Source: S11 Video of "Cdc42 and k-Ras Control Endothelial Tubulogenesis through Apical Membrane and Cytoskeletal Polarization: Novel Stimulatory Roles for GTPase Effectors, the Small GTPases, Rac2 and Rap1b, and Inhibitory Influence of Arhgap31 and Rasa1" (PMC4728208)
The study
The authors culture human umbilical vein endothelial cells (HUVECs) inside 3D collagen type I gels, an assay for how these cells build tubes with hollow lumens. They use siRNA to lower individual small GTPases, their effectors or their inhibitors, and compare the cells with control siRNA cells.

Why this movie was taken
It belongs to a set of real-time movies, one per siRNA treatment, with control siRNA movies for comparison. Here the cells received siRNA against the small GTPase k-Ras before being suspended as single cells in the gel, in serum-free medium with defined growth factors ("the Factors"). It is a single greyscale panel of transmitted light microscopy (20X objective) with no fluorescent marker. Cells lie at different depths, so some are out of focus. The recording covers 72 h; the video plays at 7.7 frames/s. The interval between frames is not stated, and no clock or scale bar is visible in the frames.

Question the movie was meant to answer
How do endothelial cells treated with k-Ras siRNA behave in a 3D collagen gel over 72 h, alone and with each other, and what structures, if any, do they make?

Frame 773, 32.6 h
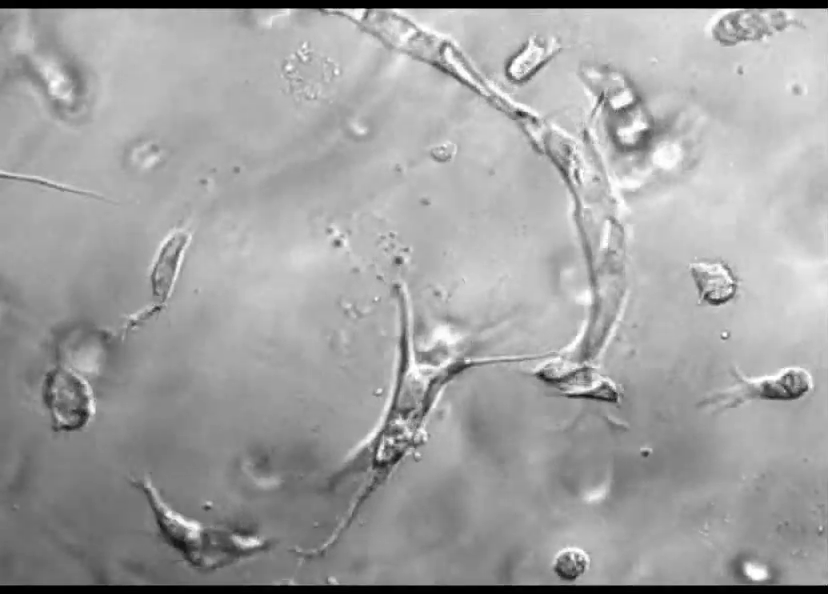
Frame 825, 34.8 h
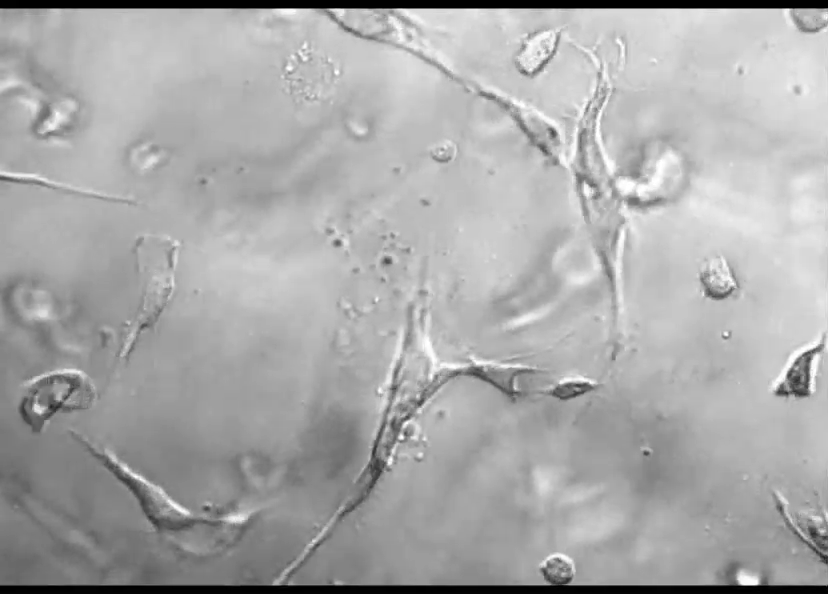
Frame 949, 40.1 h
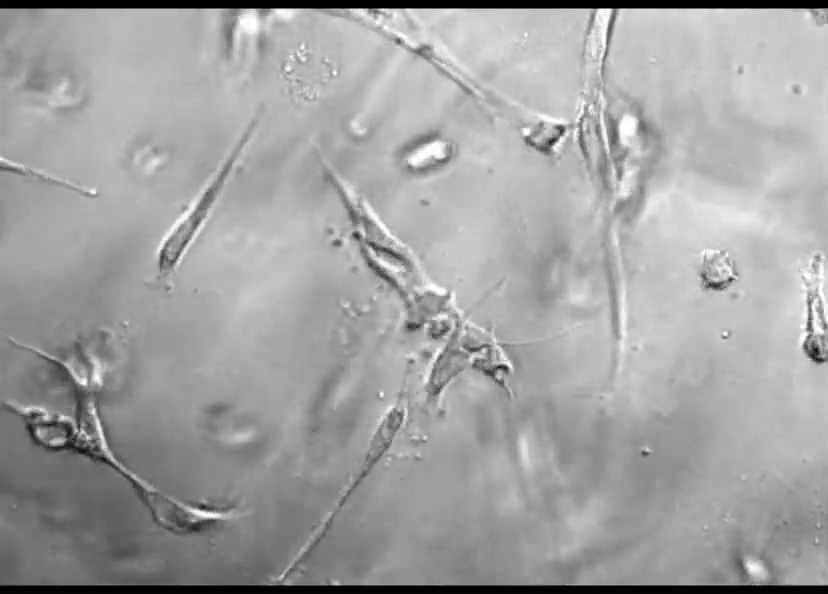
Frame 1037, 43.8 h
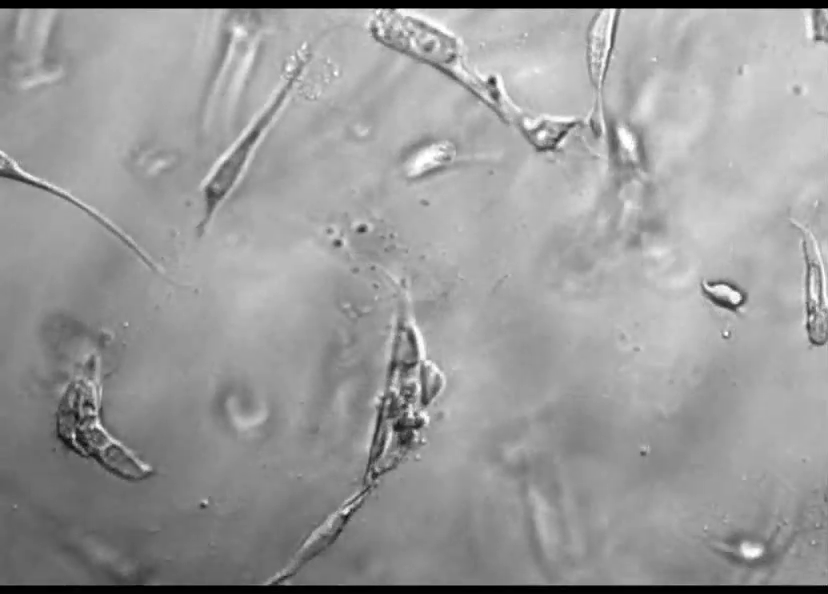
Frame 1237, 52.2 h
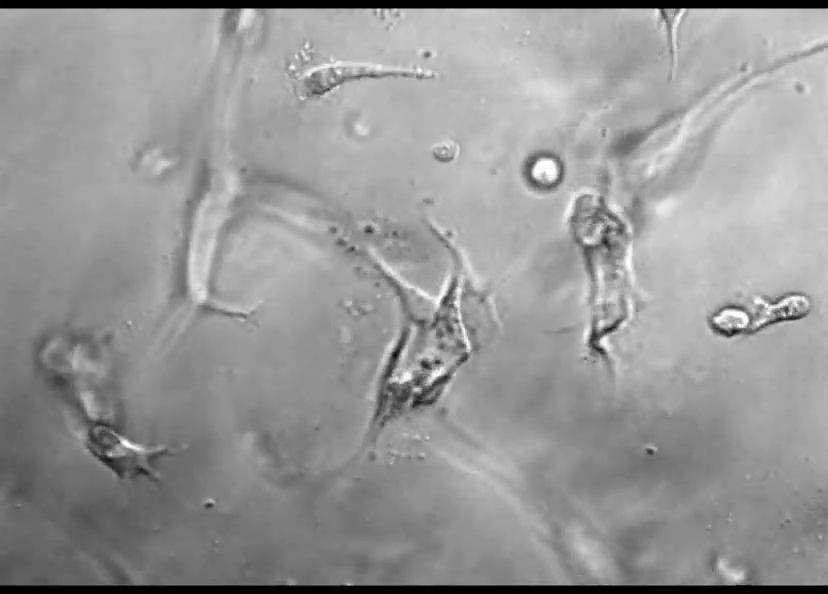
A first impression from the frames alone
One migrating cell appears to shuttle along the same oblique path, with the ring of cell fragments as its repeated end point. Seen: an elongated cell points at the ring at 26.7 h and lies along an oblique line with one end on the ring at 30.8 h. It is away at the lower left by 34.8 h, lies along nearly the same line at 39-45 h, and sits on the ring at about 47 h. It leaves by 53.5 h, is again oblique at 55.5-59.8 h, gathers on the ring at 63.8 h, stretches from it on a similar line at 65.4-69.9 h, and is back on it at 71.5-72.0 h. Known: endothelial cells clear tunnels in collagen and align fibres, and both can guide migration. Inference: the cell may be held in a track that it, or the ring's depositor, made, with the ring as an adhesive stop. Repeated reuse of one axis says more than a single return. Identity is least certain at 34.8-39 h, when the cell flattens and fades, and around 52-55 h.

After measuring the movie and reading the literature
One vessel cell shuttles repeatedly along one corridor
In a collagen gel, one blood-vessel cell kept reversing along a single slanting corridor for about two days and three times came to lie at a ring of debris left by other cells, but a simulated cell bouncing at random in that corridor reaches that end about as often.

What cannot be tested comes first: the collagen was not imaged, so a tunnel or aligned bundle is inference, and the ring result rests on one cell and three visits.

Within that limit the first reader's description holds. An isolated, two-ended endothelial cell was followed through the stretches of doubtful identity at the finest stored interval, 7.6 minutes. It flattens, blebs and fades at the lower left around 37 h, recovers, rounds up at the fragment ring at about 46 h and walks away at about 54 h.

Its movement is strongly axial: over 72 h it spreads 97 px along a 55-degree line and 15 px across, with nine large reversals. Isotropic persistent walks with its step lengths almost never match its directional alignment, even after 10 px of reading error is added; the weakest null, built from its own turns in the late window, gives p = 0.03. It lies at the ring three times, for about 7 h, about 1 h and the last half hour, whatever radius from 25 to 70 px is used.

The interpretation weakens on measurement. The path is not single: the body axis swings between 33 and 72 degrees and passes differ by a cell width or more. "Corridor" fits better than "tunnel". The ring is not a strict stop, since the cell overshoots it. A simulated walker bouncing in the same range reaches that end about as often in all twelve settings tried. The one hint in favour of the ring is the long first stay, unusual in two late-window settings (p 0.02, 0.05) and ordinary or borderline in ten. That walker's limits were taken from the cell itself, so it is a lenient comparison.

The ring's origin is seen: a rounded, blebbing cell and a neighbour merged there and left upwards by 9.7 h, leaving a shell of fragments. That the shell encloses a hole is inferred.

Of five hand-picked cells tracked, two shuttled: this one and one in the Cdc42 plus k-Ras movie, on a tighter line with no ring noticed. One cell in each control movie, and another here, did not. This cannot show dependence on k-Ras.

The paper reports only motility and unsustained tubes for this movie; Fig 1, S1 and S3 Figs show no paths. Tunnel reuse and long oscillation over self-made footprints are known. Neighbour contacts remain a serious rival for later passes.

Verdict: a real, well-resolved event and a new case of known one-dimensional guidance; only re-entry into others' vacated site is fresh, in one cell.

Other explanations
(1) Ring or vacated site as adhesive stop or preferred niche: about 17%. For: compact rounding there for about 7 h and two later returns; dwell p down to 0.02-0.05 in 2 of 12 settings, uncorrected. Against: visit number is ordinary in all 12; overshoots; one cell, one ring.
(2) Tethering or pulling by neighbours: about 19%. For: the lower-left tip sits beside an out-of-focus clump at 1342-1423; the upper end meets a process from the central cluster at 1279-1465; a filopodium touches the cell at about 907-1075. Against: the 31-37 h return began before most of these. No force or depth test possible.
(3) Different cells exchanged: under 2%; excluded at 7.6 min sampling in the doubtful gaps.
(4) Chance geometry of an unguided 2D walk: about 2%; alignment tests in checks, weakest p 0.03.
(5) Stage drift or display artefact: under 1%; debris is static.

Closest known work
Nearest opened: PMC8257581 (passages). Single MDCK cells on printed 1D lines oscillate, tracked over 48-96 h, with amplitude beyond cell size, reversing at the edge of visited ground marked by their own fibronectin/laminin footprint. Same: long back-and-forth runs over visited ground. Differs: epithelial cells, printed lines and 2D, own footprint.
PMC9441561 (passages): same-laboratory review; once MT1-MMP tunnels exist, ECs and EC tube networks migrate and remodel in them independently of MT1-MMP, and pericytes move up and down tubes. Same: endothelial cells in 3D matrix, tunnel reuse. Differs: no isolated cell shuttling to another cell's vacated site in the passages read.
PMC9395190 (passages): in cell-derived matrix, force dipoles oscillate at both ends, and nucleus-free fragments switch direction about every 36 min. Same: reversals in 3D. Differs: minutes, not hours.
PMC10980809, PMC9110550 (abstract openings only): matrix microtracks and collagen channels.
Left as new: one cell re-entering and rounding up in a site vacated by others.

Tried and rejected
Came out against the reading: one narrow path (angles 33-72 deg, passes up to about 35 px apart); ring as strict end point (overshoot); excess ring visits (none); visible track (none, a check, no positive control). Came out partly for a ring effect: dwell p 0.02 and 0.05 in two late-window settings, 0.09-0.39 in the other ten, uncorrected. Two coarse-sampling settings record only 1 or 2 of the 3 visits. Variance fraction was a poor test because straight walks also score high. Phase correlation failed where cells crossed the window; only clear frames were used. k-Ras dependence cannot be judged: both shuttling cells are in k-Ras-knockdown movies, but 5 hand-picked cells are too few. Not runnable here: collagen reflection, MT1-MMP inhibition, depth.

